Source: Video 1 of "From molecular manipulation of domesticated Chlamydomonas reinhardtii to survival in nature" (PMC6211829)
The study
A review of the natural history of the single-celled green alga Chlamydomonas reinhardtii, covering its habitats, life cycle, physiology and interactions with other organisms.

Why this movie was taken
It illustrates the section on biotic interactions, with algal cells and the soil bacterium Pseudomonas protegens. It appears to be colour transmitted-light microscopy in a single field; no fluorescent marker is mentioned. The paper gives the algal cell diameter as 5-10 µm, with two anterior cilia used for swimming. Strains, medium, cell numbers, objective and frame interval are not stated, and there is no scale bar in the frames shown. A clock (mm:ss) is printed at lower left: 0000 in the first frame, 04:07 in the last. The clock's style differs between these frames, so the file may join more than one clip (possibly algae without and with bacteria) and the clock may restart; this is unsure. A pale patch near the centre is in both frames; the paper does not explain it.

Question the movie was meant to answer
How do the algal cells and the bacteria move and where are they relative to each other over a few minutes?

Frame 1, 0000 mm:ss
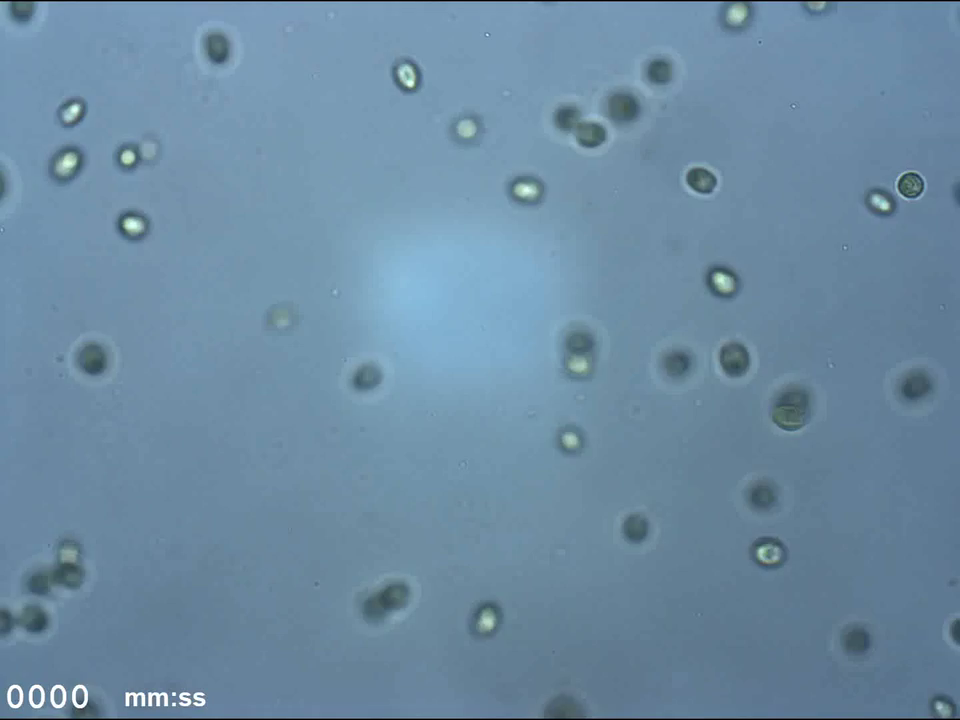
The system is a suspension of Chlamydomonas reinhardtii, a single-celled alga whose cup-shaped chloroplast feeds it by photosynthesis and whose two anterior cilia pull it through water with a breaststroke-like beat. Steering by its eyespot, it can move toward or away from light. The partner is Pseudomonas protegens, a much smaller soil rod that swims with flagella. In other work these bacteria gathered around algal cells and released the cyclic lipopeptide orfamide A, which raised algal cytosolic calcium and made the cells shed their cilia (PMC5701020). Losing cilia would cost an alga its means of escape, so the movie asks who moves and who approaches whom.

At the start the algae are mostly separate, a little over forty round to oval cells scattered through the liquid. They lie at several depths, so bright or dark centres probably reflect focus rather than different physiological states. A few pairs and small groups could be touching cells or cells overlapping in depth. No alga wears a coat of bacteria, as expected if, as in the original report of such a film, the algae are first recorded alone; the tiny specks between them are then probably debris. Cilia are not resolved, and one still frame cannot tell swimming algae from immobile ones. The pale central patch has no cellular outline, and may be optical.

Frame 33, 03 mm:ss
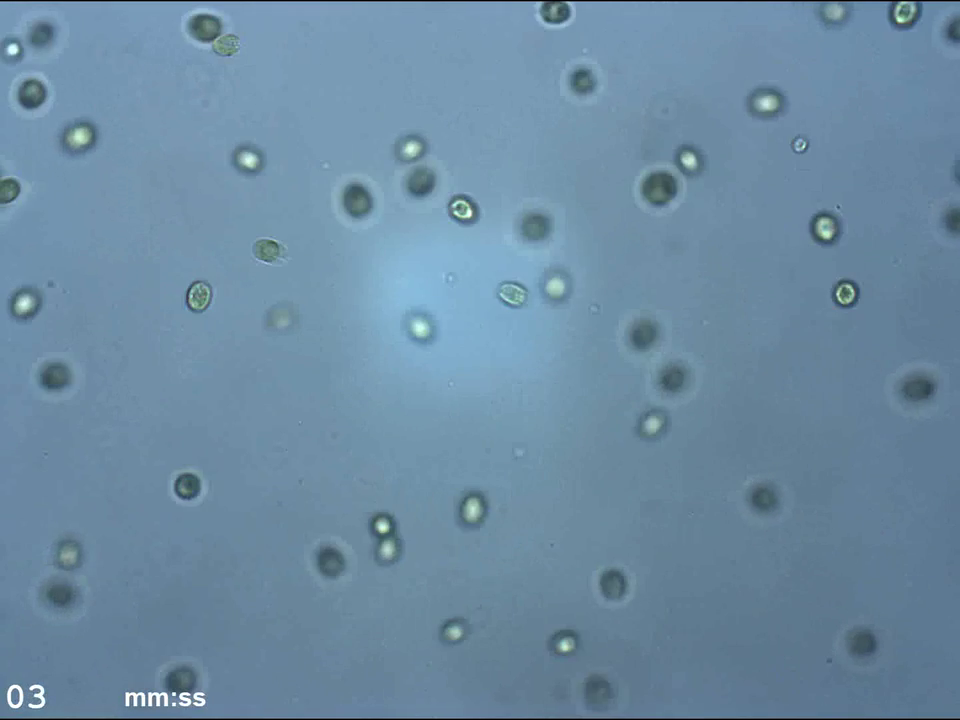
Most of the algae are free-swimming, so their cilia are probably intact and beating. Between the first two images most cells shift by only about a cell diameter and keep their arrangement; after that nearly every cell has changed place at each new image, about three quarters of a second apart, and the early pairs and groups have largely broken up. Most of those groupings were therefore chance overlaps or brief encounters rather than lasting clumps. Inside each cilium, ATP-driven dynein motors slide microtubules to produce the beat. In other work this carries Chlamydomonas roughly 100 µm per second, enough to reshuffle a field this size within a few seconds.

A few out-of-focus cells, including the faint one beside the central patch, stay put. They argue against bulk flow and are probably stuck to glass or not beating. Cell number stays similar, without obvious gathering, so nothing suggests a shared steering cue. No alga has gained a visible bacterial coat; the swimming fits algae without bacteria. The unmoving patch is probably optical.

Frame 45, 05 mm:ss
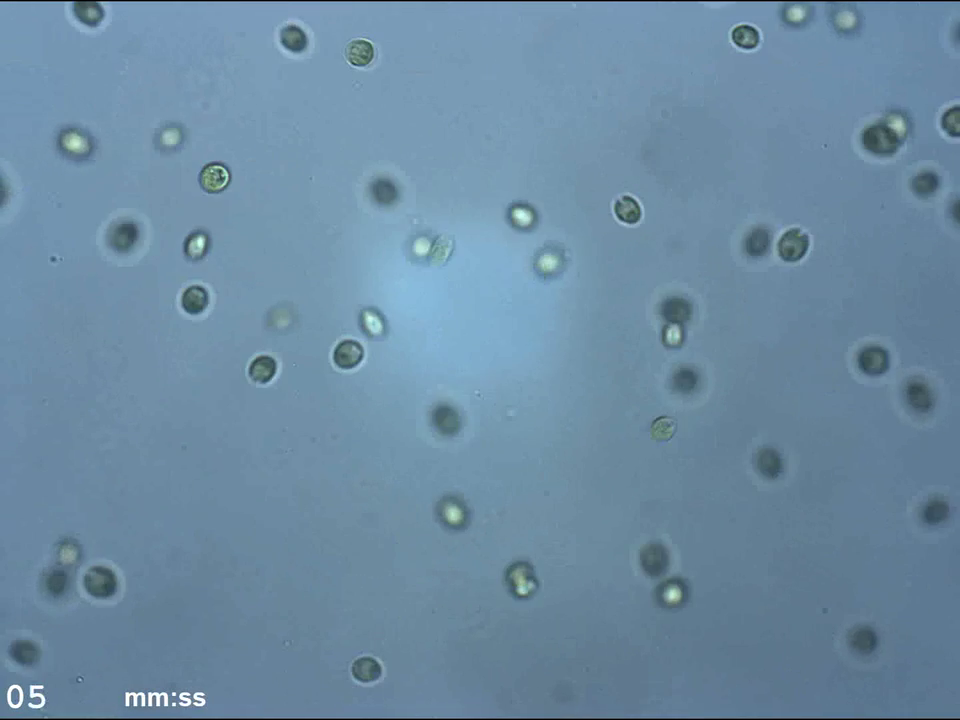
The algae are still swimming with no sign of being slowed. Nearly all the mobile cells have changed position at each new image, so individual tracks cannot be followed, while the count stays in the forties. With cells 5-10 µm wide, the field spans roughly 200-400 µm, so typical speeds from other work would reshuffle it within a few seconds. The new pairs appear and dissolve at random, consistent with cells passing at different depths rather than adhering.

A minority, more than I noted before, remain near their previous spots, including the faint cell beside the central patch and several other blurred ones, some shifting slightly. They are probably attached to glass or weakly motile.

In a few in-focus cells, a clear notch interrupts the dark body. This is probably the open mouth of the cup-shaped chloroplast, near the pole where the cilia emerge. No bacterial coat is visible, so there is still no evidence of bacterial immobilisation.

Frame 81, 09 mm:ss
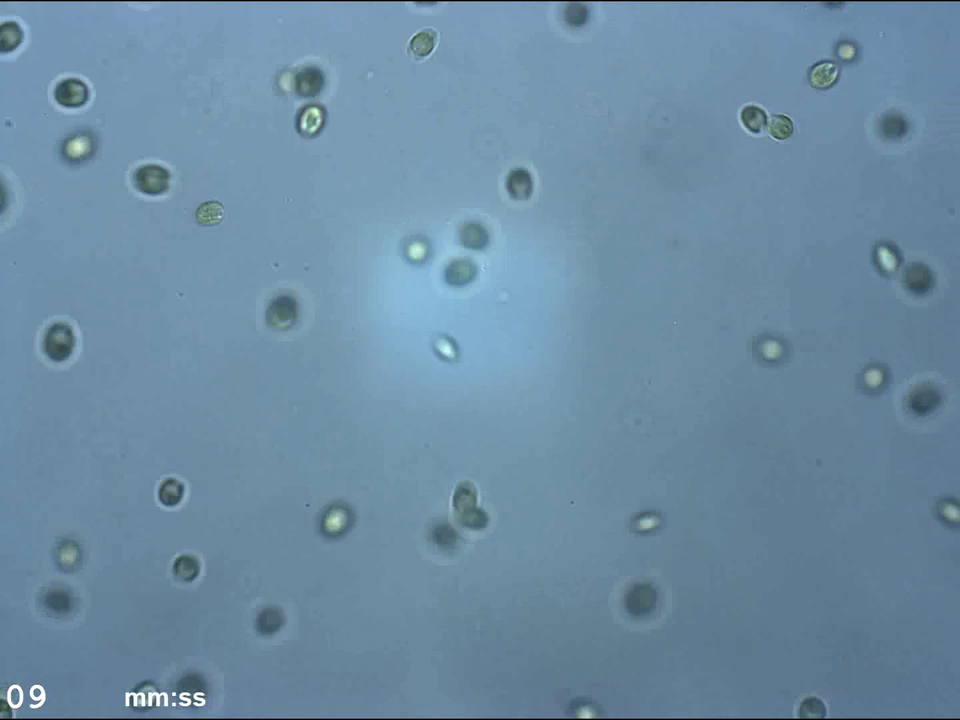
The algae are still swimming freely, so the population shows no sign of losing its cilia. Most cells keep replacing one another between successive moments, about forty-five remain in view, and their pairings are short-lived. Even the two in-focus cells now side by side toward the upper right, probably at nearly the same depth, were not paired there a moment earlier. This fits near-collisions between swimmers rather than adhesion. Cells appear both round and oval, as expected when egg-shaped bodies tumble or point differently; in other work Chlamydomonas also rotates as it swims.

A few blurred algae hold their places while others pass, including one near the upper left, the lower-left pair and one near the right edge. They are probably attached or barely motile, a minority that is not growing. The faint cell beside the central patch, stationary until now, has given way to a darker one; a swimmer may be covering it, or it changed depth. No bacterial coat is visible.

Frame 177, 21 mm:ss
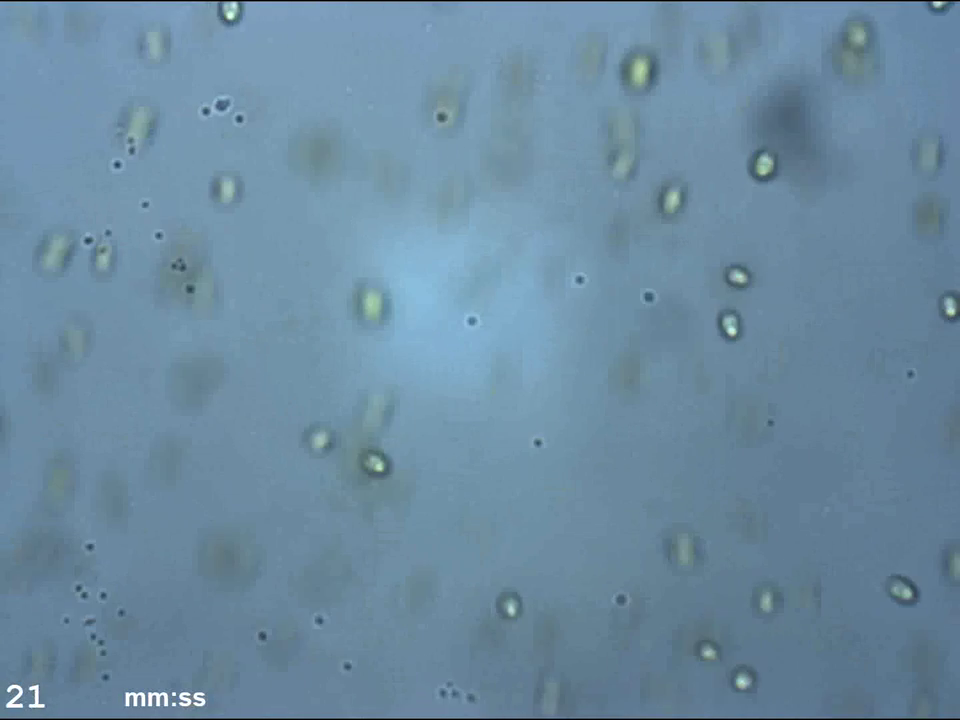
The algae swim on unimpaired until about clock 18, still reshuffling while the anchored minority holds its places. The faint cell beside the central patch soon reappears in the same spot, so the darker cell I noted there was a passing swimmer covering it.

At about 19 the whole population is replaced at once, including the anchored cells. That is too abrupt for a physiological response. In the original report the bacteria were introduced from a corner of the coverslip after 19 seconds (PMC5701020), so the added drop most probably shifted the liquid and the plane in focus. The central patch stays put, confirming that it belongs to the optics.

Most algae now lie out of focus behind small dark bodies, roughly a third of an algal width. These could be *Pseudomonas*, seen end-on or clumped, or debris. Their groups stay sharp and appear to shift together, while many algae are smeared along one common axis. The algae are therefore probably being carried by the incoming liquid past bodies resting on a surface, not swimming together. Some bodies overlap algae, but attachment, bacterial attraction and cilia loss remain unproven.

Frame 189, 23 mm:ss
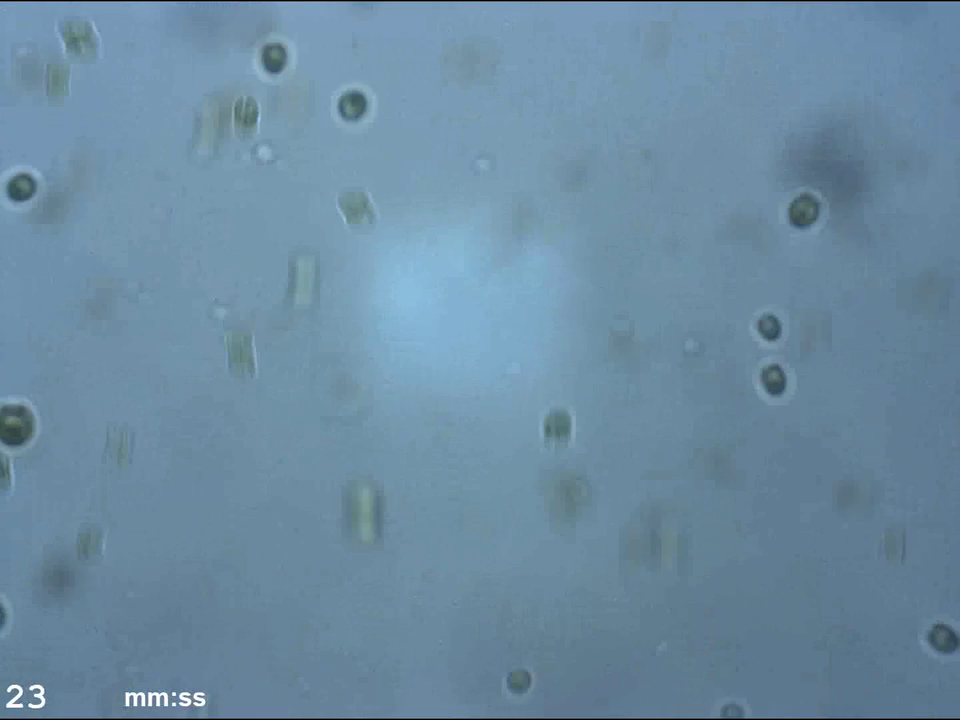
The population now separates into resting algae and moving ones. About seven algae, including the close pair on the right and the cell near the dark smudge, shift by about the same amount as the small bodies and the smudge, keeping their spacing. Both groups are probably stuck to the same glass surface while the sample moves. These algae go from bright-centred, to finely grained, to dark with a halo, as the bodies turn from dark to bright to faint; that is refocusing, not physiology.

The bodies therefore did not swim, gather on algae or disappear. They could be settled *Pseudomonas* or debris, but they are not evidence of attraction.

The other algae keep changing position and are smeared along one axis while resting cells stay sharp, so the liquid moves and not only the stage. With the bacterial suspension just added, inflow is the likely cause; shared steering such as phototaxis is not needed to explain it. Whether the resting cells lost their cilia or merely adhere cannot be seen.

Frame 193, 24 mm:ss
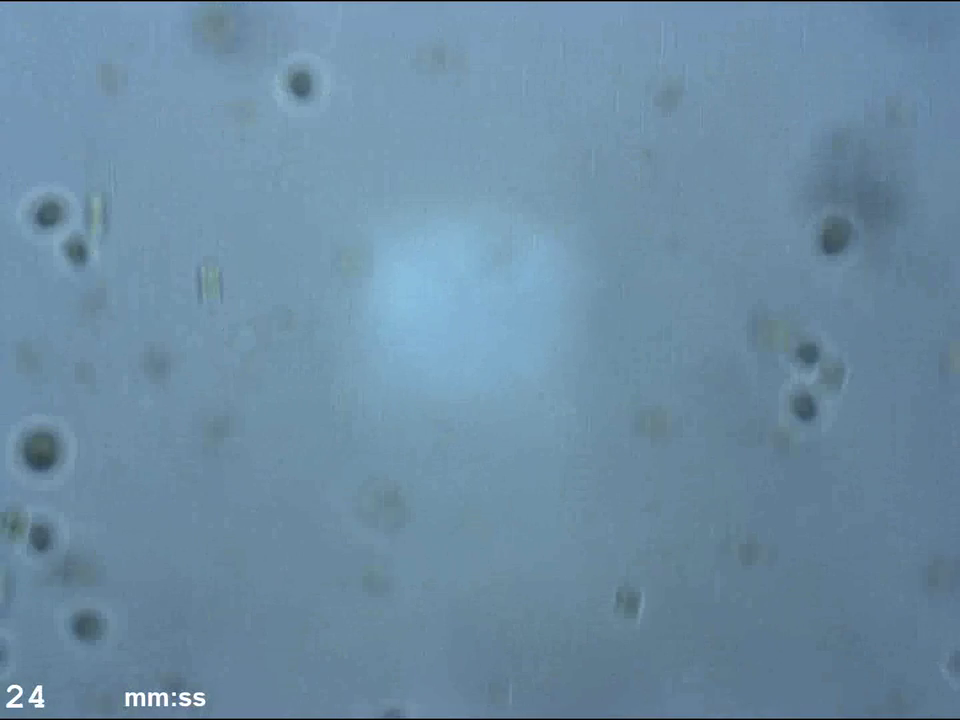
The algae still form two groups. The resting ones, including the close pair on the right, the cell against the dark smudge and two on the left, share one diagonal shift and keep nearly the same spacing. They are therefore carried with the glass, not swimming. Their darker interiors and wider halos fit further refocusing.

The other algae have moved, and those smeared remain stretched along the same axis, not along the glass's diagonal shift. That shared axis fits liquid still flowing in with the added bacteria rather than each cell steering for itself, so it cannot show whether their cilia beat. They look fewer, probably because focus has left their depth and because the added liquid dilutes them.

Rest may be temporary: a sharp, haloed alga near the top has left, while three similar ones have appeared on the left. Arrivals may have touched or paused near the glass; one frame cannot show that they stopped. Swimmers stopping at glass could mimic immobilisation, so it is not evidence of cilia loss. The faint cell beside the right-hand pair is probably passing. No bacterial coat is visible.

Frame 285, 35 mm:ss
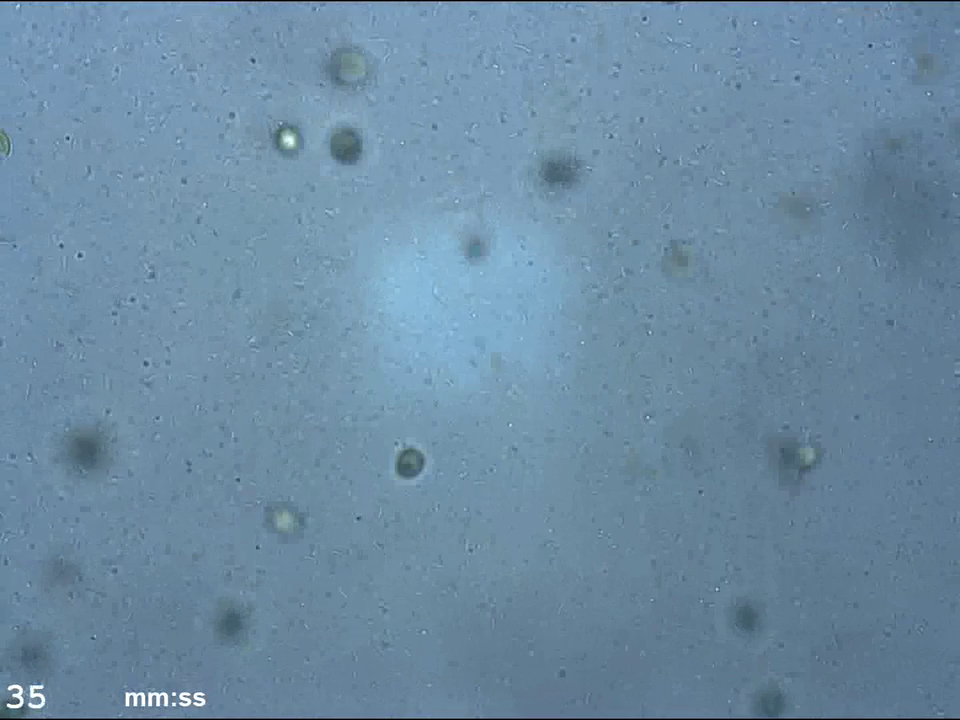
The algae now share the liquid with a dense suspension of bacteria, almost certainly *Pseudomonas protegens*. From about clock 24 the liquid carries fine streaks along the earlier smearing axis, and by 26 these have settled into countless short rods, far smaller than an alga, filling the spaces between cells. The bacteria were therefore swept in by flow, which also explains the smeared algae.

From about 29 to 35, at least four blurred algae drift the same way on nearly parallel paths along that axis, and they slow as they go. They are probably carried by the dying flow and not swimming effectively, though lost cilia cannot be distinguished from intact, resting ones. Most of the other algae still change place between one image and the next, only about one in five being found where it was, so most probably still swim. One large blurred cell stays almost in place, probably on glass.

The rods remain roughly evenly spread, and the sharp alga near the centre has no evident coat. Bacteria and algae therefore mix here without visible gathering; individual bacterial swimming cannot be followed.

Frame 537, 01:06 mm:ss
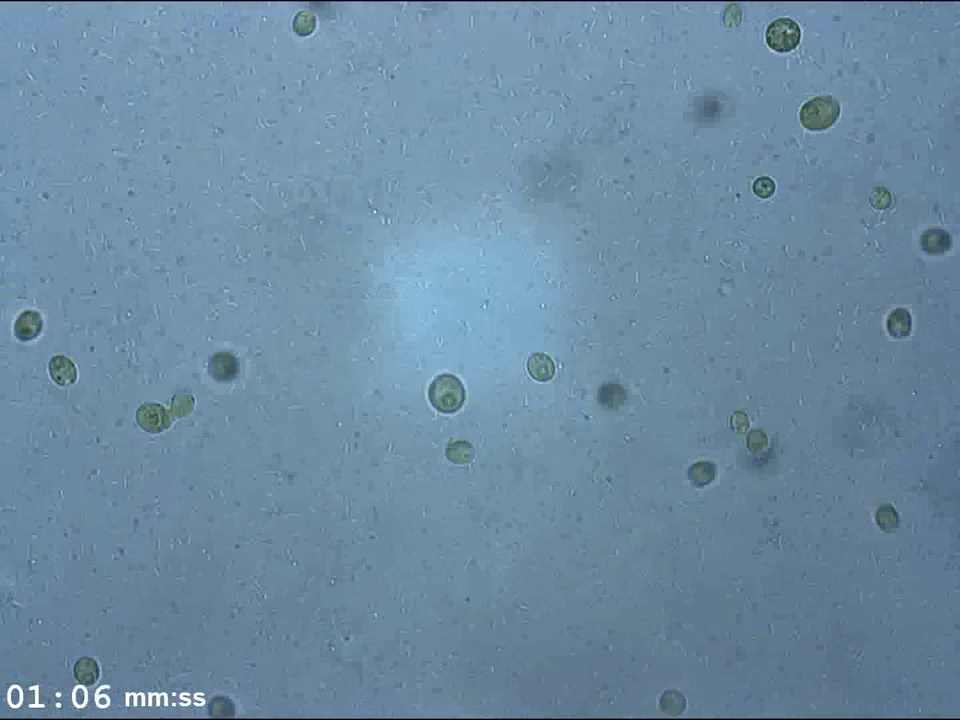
The algae are losing effective swimming among the bacteria, without any bacterial crowd around them. Before the bacteria came about one alga in six was found in the same place in the next image; here the share climbs to about a quarter around 40 and nearly half by the end of the minute. From 59 to 01:05 about ten algae, large and small, sharp and blurred, including a touching pair, hold their places for six seconds while only a few others come and go. This is some forty seconds after the first disturbance of the liquid. In other work orfamide A alone stopped these algae within 30-40 seconds (PMC5701020), so a secreted product is a plausible cause, though sticking to glass would look alike and no cilia are resolved. Around 50 the small dark bodies return while the rods fade; that is a change of focal depth, and it places the bodies near a different plane from the rods.

At 01:05-01:06 the whole arrangement changes at once as the sample is moved, and about twenty algae now lie sharply in one plane among evenly spread rods.

Their interiors are readable: the large cell near the centre contains a round body that is probably the pyrenoid, the Rubisco-rich, CO2-fixing compartment of the chloroplast. Size differences probably reflect growth before division. Two pairs touch or overlap, but no alga has an evident bacterial coat.

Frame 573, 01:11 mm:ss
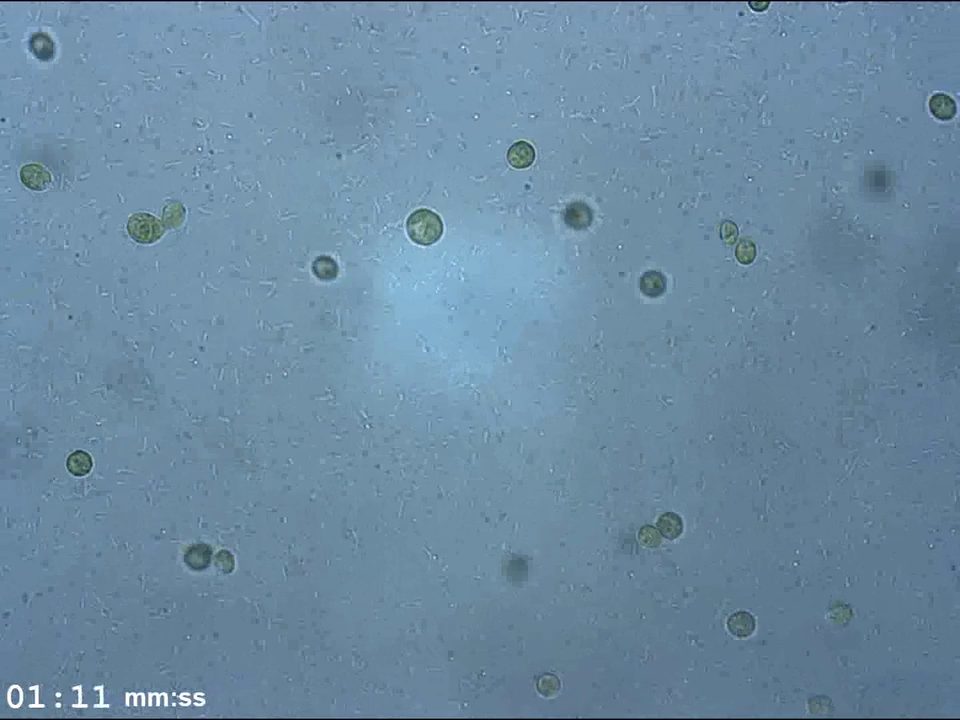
Most of the sharply focused algae are resting. The left and right pairs and several single cells move together across the view until about 01:08, then stay put, so the sample probably shifted beneath the lens. The pairs outlast the move, so they are probably real contacts or neighbours held on glass.

Attachment looks loose. The large central alga creeps relative to its neighbours and its interior changes, so it may be turning slowly or sliding, and the touching pair at lower right swivels late on. In other work, ciliated Chlamydomonas glides on glass at about 0.9 µm per second, pulled along by its own cilia (PMC3679542), but passive drift is equally possible here.

Other algae enter and leave focus within a second, so some are probably still swimming while others rest. The *Pseudomonas* rods remain evenly spread, no denser beside an alga than far from one, even around resting algae. Resting therefore needs no visible bacterial gathering, and whether these cells have shed cilia remains unresolved.

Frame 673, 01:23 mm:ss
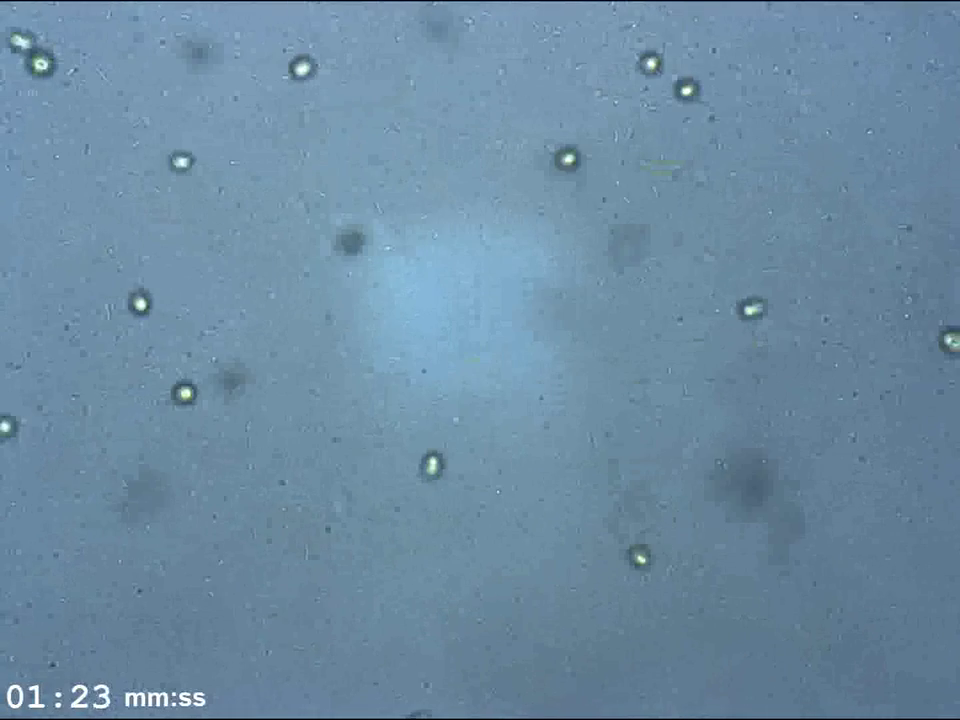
Most algae at this depth have stopped effective swimming: about fifteen stay recognisable for ten seconds, and only a few dark, blurred cells come and go at other depths. They creep slowly and separately, most by less than two diameters, so passive drift or gliding fits better than the ciliary breaststroke. Three near the centre edge closer together, while one lower-left alga moves off at about 2-3 µm per second and a neighbour that had drawn up beside it is lost from view, a brief encounter. The left and right pairs, by contrast, stay together throughout, as lasting contacts would.

Nearly all the algae turn bright-centred as the rods fade, so focus has shifted. Some that began dark and blurred catch up with the rest, so algae are probably also settling to one level, as non-swimming cells would. At about 01:22 every sharp alga is smeared along one axis at once and then a new arrangement appears, so the sample was moved to another area; most algae there look alike.

This fits cilia loss caused by *Pseudomonas*, but resting on glass could look the same. No bacterial coat is visible.

